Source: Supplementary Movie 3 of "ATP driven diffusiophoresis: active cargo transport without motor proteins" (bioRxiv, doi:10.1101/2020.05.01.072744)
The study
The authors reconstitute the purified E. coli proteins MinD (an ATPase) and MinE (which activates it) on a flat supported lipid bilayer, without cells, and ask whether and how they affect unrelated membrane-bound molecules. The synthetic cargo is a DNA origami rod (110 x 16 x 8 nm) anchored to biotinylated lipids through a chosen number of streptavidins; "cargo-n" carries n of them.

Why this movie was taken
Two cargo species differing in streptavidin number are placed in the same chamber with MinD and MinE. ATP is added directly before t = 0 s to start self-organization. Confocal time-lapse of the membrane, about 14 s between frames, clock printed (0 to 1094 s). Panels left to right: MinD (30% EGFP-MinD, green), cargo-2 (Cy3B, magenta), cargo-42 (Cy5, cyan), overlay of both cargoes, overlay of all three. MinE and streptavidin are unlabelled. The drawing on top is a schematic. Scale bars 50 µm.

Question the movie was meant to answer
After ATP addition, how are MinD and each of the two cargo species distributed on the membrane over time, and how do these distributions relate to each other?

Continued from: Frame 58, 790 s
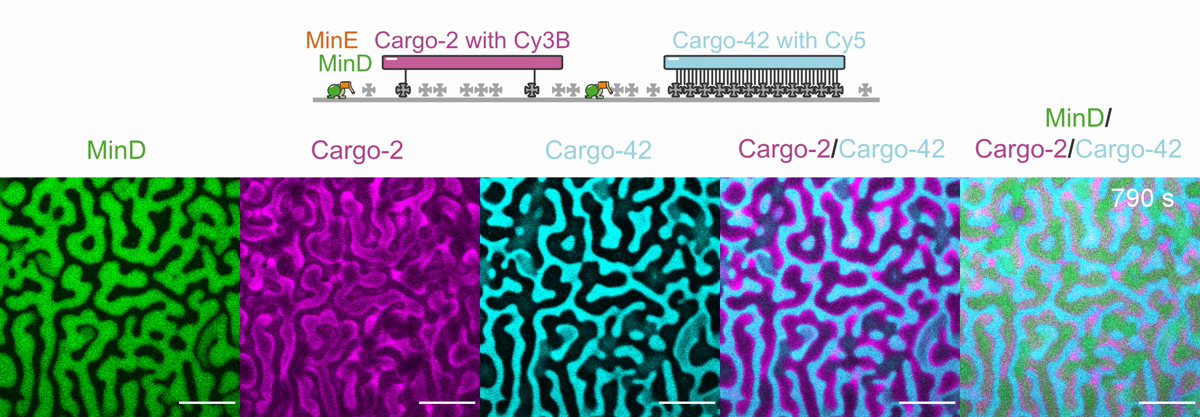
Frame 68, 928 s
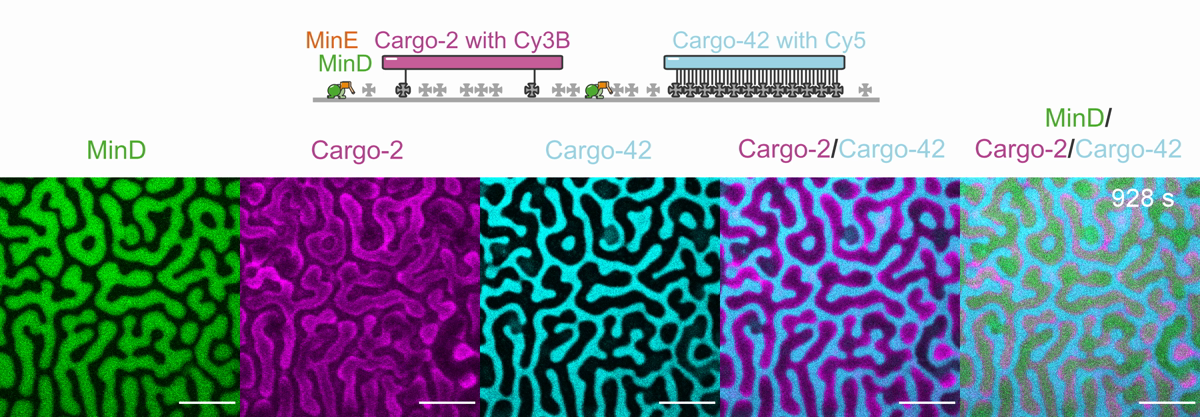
MinD is now holding a labyrinth of similar-width bands across most of the field, about 10 µm wide with gaps near 8 µm, and its few remaining corrections support a preferred spacing. In the upper-left carpet, the holes enlarge and join channels by about 859 s, cutting it into bands. A small hole at centre-right likewise becomes a branched channel. Conversely, MinD rebinds in the swollen end of an upper-centre channel, forming a round island by 900 s, and the wide areas at left and within the lower-centre hook narrow.

At lower right, MinD fills a wide curved channel, turning it into a C-shaped band. The remaining gap shifts inward and eats into the round domain beside it, which shrinks to an island. Cargo-2 is compressed beneath that island, more than doubling since 790 s although MinD never leaves, while cargo-42 rings it. The C-shaped band is poor in both cargoes, because cargo-42 held this former channel and has now drained out.

Cargo-42 has taken over the once cargo-2-rich holes at upper left, lingers as haze beneath the new upper-centre island and otherwise fills a sharp network. Cargo-2 lines its edges and is clearly more abundant within the MinD bands than in the channels, the reverse of its early distribution.

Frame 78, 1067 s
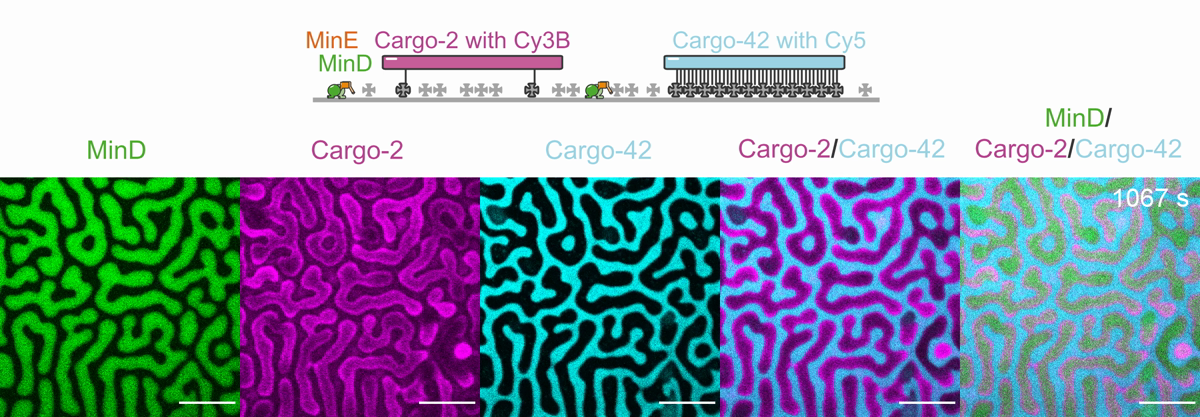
MinD has largely settled into its labyrinth: most bands, including the closed loop at upper centre, keep their shape, so binding and MinE-triggered release now nearly balance along their edges. Corrections continue at a few sites. MinD enters wider channels beside the C-shaped band and a patch near the upper-left border, both by about 956 s.

Cargo-42 again lags there, lingering as haze beneath the new MinD, but it has drained from beneath the upper-centre island seen at 928 s and from the C-shaped band. A stable band thus needs one to two minutes to expel most of the many-anchored rods. Elsewhere cargo-42 fills the channels, while cargo-2 outlines the bands as continuous thin lines and spreads weakly into their interiors.

Inside the C-shaped band, the small MinD island persists with a compact, bright cargo-2 core beneath it and cargo-42 filling the ring-shaped gap around it. The core has stopped brightening. MinD alone evidently does not expel the weakly anchored rods here, probably because the cargo-42 ring blocks their way out.

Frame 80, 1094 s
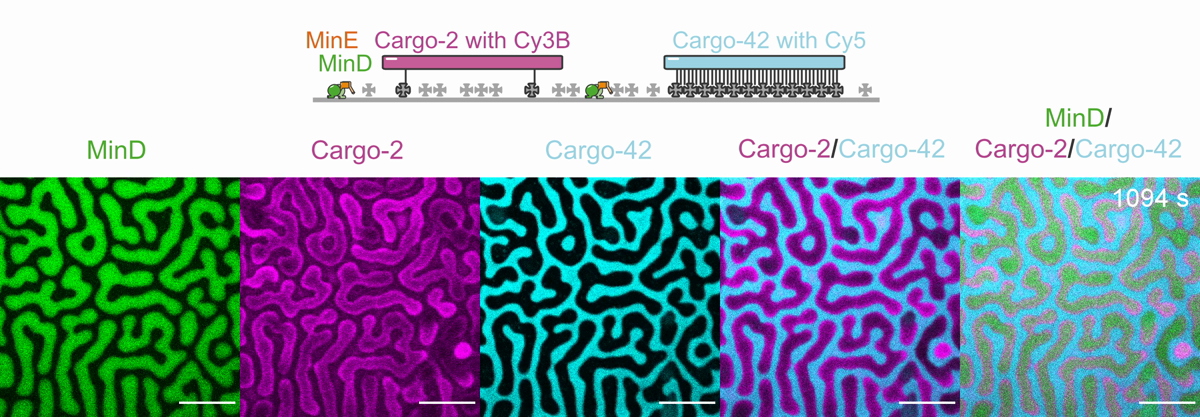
MinD has essentially reached a quasi-stationary labyrinth: almost every band keeps its shape over these 27 s, so attachment and MinE-triggered release probably balance, with ATP turnover continuing unseen. One clear correction remains at the upper right, where a thin stretch of a MinD loop breaks and leaves a hook, another narrow strip lost between two MinD-free zones.

The cargoes keep their sorted order. Cargo-42 fills the MinD-free network and is close to absent beneath the bands, with its haze fading under the recently formed upper-left patch. Cargo-2 peaks along the inner edges of the bands, declines toward their centres and is lowest in the channels, so across the field it now follows MinD rather than avoiding it. Cargo-42 probably wins the channels and pushes the weakly anchored rods back toward MinD, rather than MinD attracting them: in a companion chamber with cargo-2 alone, cargo-2 fills the MinD-free channels. The core at lower right is the extreme case, with cargo-2 still concentrated beneath its MinD island and ringed by cargo-42.

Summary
MinD and MinE turn ATP into a self-organising membrane pattern. In earlier work, MinD-ATP binds cooperatively and MinE triggers its hydrolysis and release, and such patterns transport unrelated lipid-anchored molecules (PMC6158289). Here that cycle also rearranges two DNA rods with no known affinity for either protein. At 0 s MinD is weak and even, and both cargoes are mixed. MinD loads uniformly, then clears into patches by 83 s, with both cargoes depleted beneath them and cargo-42 soon far more so. By 180 s MinD has inverted into a carpet with holes, on the sites of the old patches, that collect both cargoes. From about 250 to 600 s MinD repeatedly opens new gaps, refills old ones and loses narrow strips, while cargo-42 follows with a delay of tens of seconds to two minutes. Corrections become fewer after about 620 s, and by 1067–1094 s MinD holds a quasi-stationary labyrinth, with bands about 10 µm wide and gaps near 8 µm. Cargo-42 fills the MinD-free channels, and cargo-2 has moved out of them to the edges and interiors of the bands. Probably dense MinD transports the rods by friction or crowding, with more anchors giving it a stronger grip; the movie does not show the mechanism.

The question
The movie answers this clearly for the distributions, but only partly for their cause. From an even start, MinD and cargo-42 become almost perfectly complementary (correlation about −0.97 at 1094 s). Cargo-2 reverses its relation to MinD. It avoids MinD early, sharing the gaps with cargo-42 (about −0.6 at 277 s), is neutral near 640 s, and ends following MinD (about +0.57). It is then highest just inside the band edges, intermediate in band interiors and lowest in the channels. The cargoes are therefore sorted from each other as well as from MinD. MinD does not need to attract cargo-2 to explain this: in a companion chamber with cargo-2 alone, it ends up filling the MinD-free channels. Competition with cargo-42 for those channels is thus the likely cause. Cargo-42 alone is also excluded more completely than cargo-2 alone. The authors report that without MinE everything stays uniform.

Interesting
First, in MinD strips narrowing between two cargo-42 lines, cargo-2 builds up while MinD is still bound, before the strip is lost (360–388 s, 402–443 s, 457–498 s). Cargo-42 floods in afterwards. In broad carpet, cargo-2 instead rises as MinD leaves, ahead of cargo-42 (790 s). The order is measured; the squeezing by cargo-42 is a guess. The same geometry leaves a cargo-2 core under a shrinking MinD island ringed by cargo-42 (928–1094 s). Omitting cargo-42, or bleaching the core to measure exchange, would test this.

Second, MinD refilling a gap usually leaves a thin MinD-free margin (332 s, 498 s), and strips between two gaps tend to vanish. MinE lingering at borders could explain both, and crowded cargo-2 may contribute to strip loss. The pattern is clear, the explanation a guess; imaging labelled MinE would test it.

Third, until about 235 s nearly all MinD-free holes open on or beside the first MinD patches, so the first pattern shapes the second. The rods need not be responsible, because a companion chamber with streptavidin but no rods shows the same inheritance. Retained MinE or displaced streptavidin could carry it. Labelled MinE, and a chamber without streptavidin, would separate them.

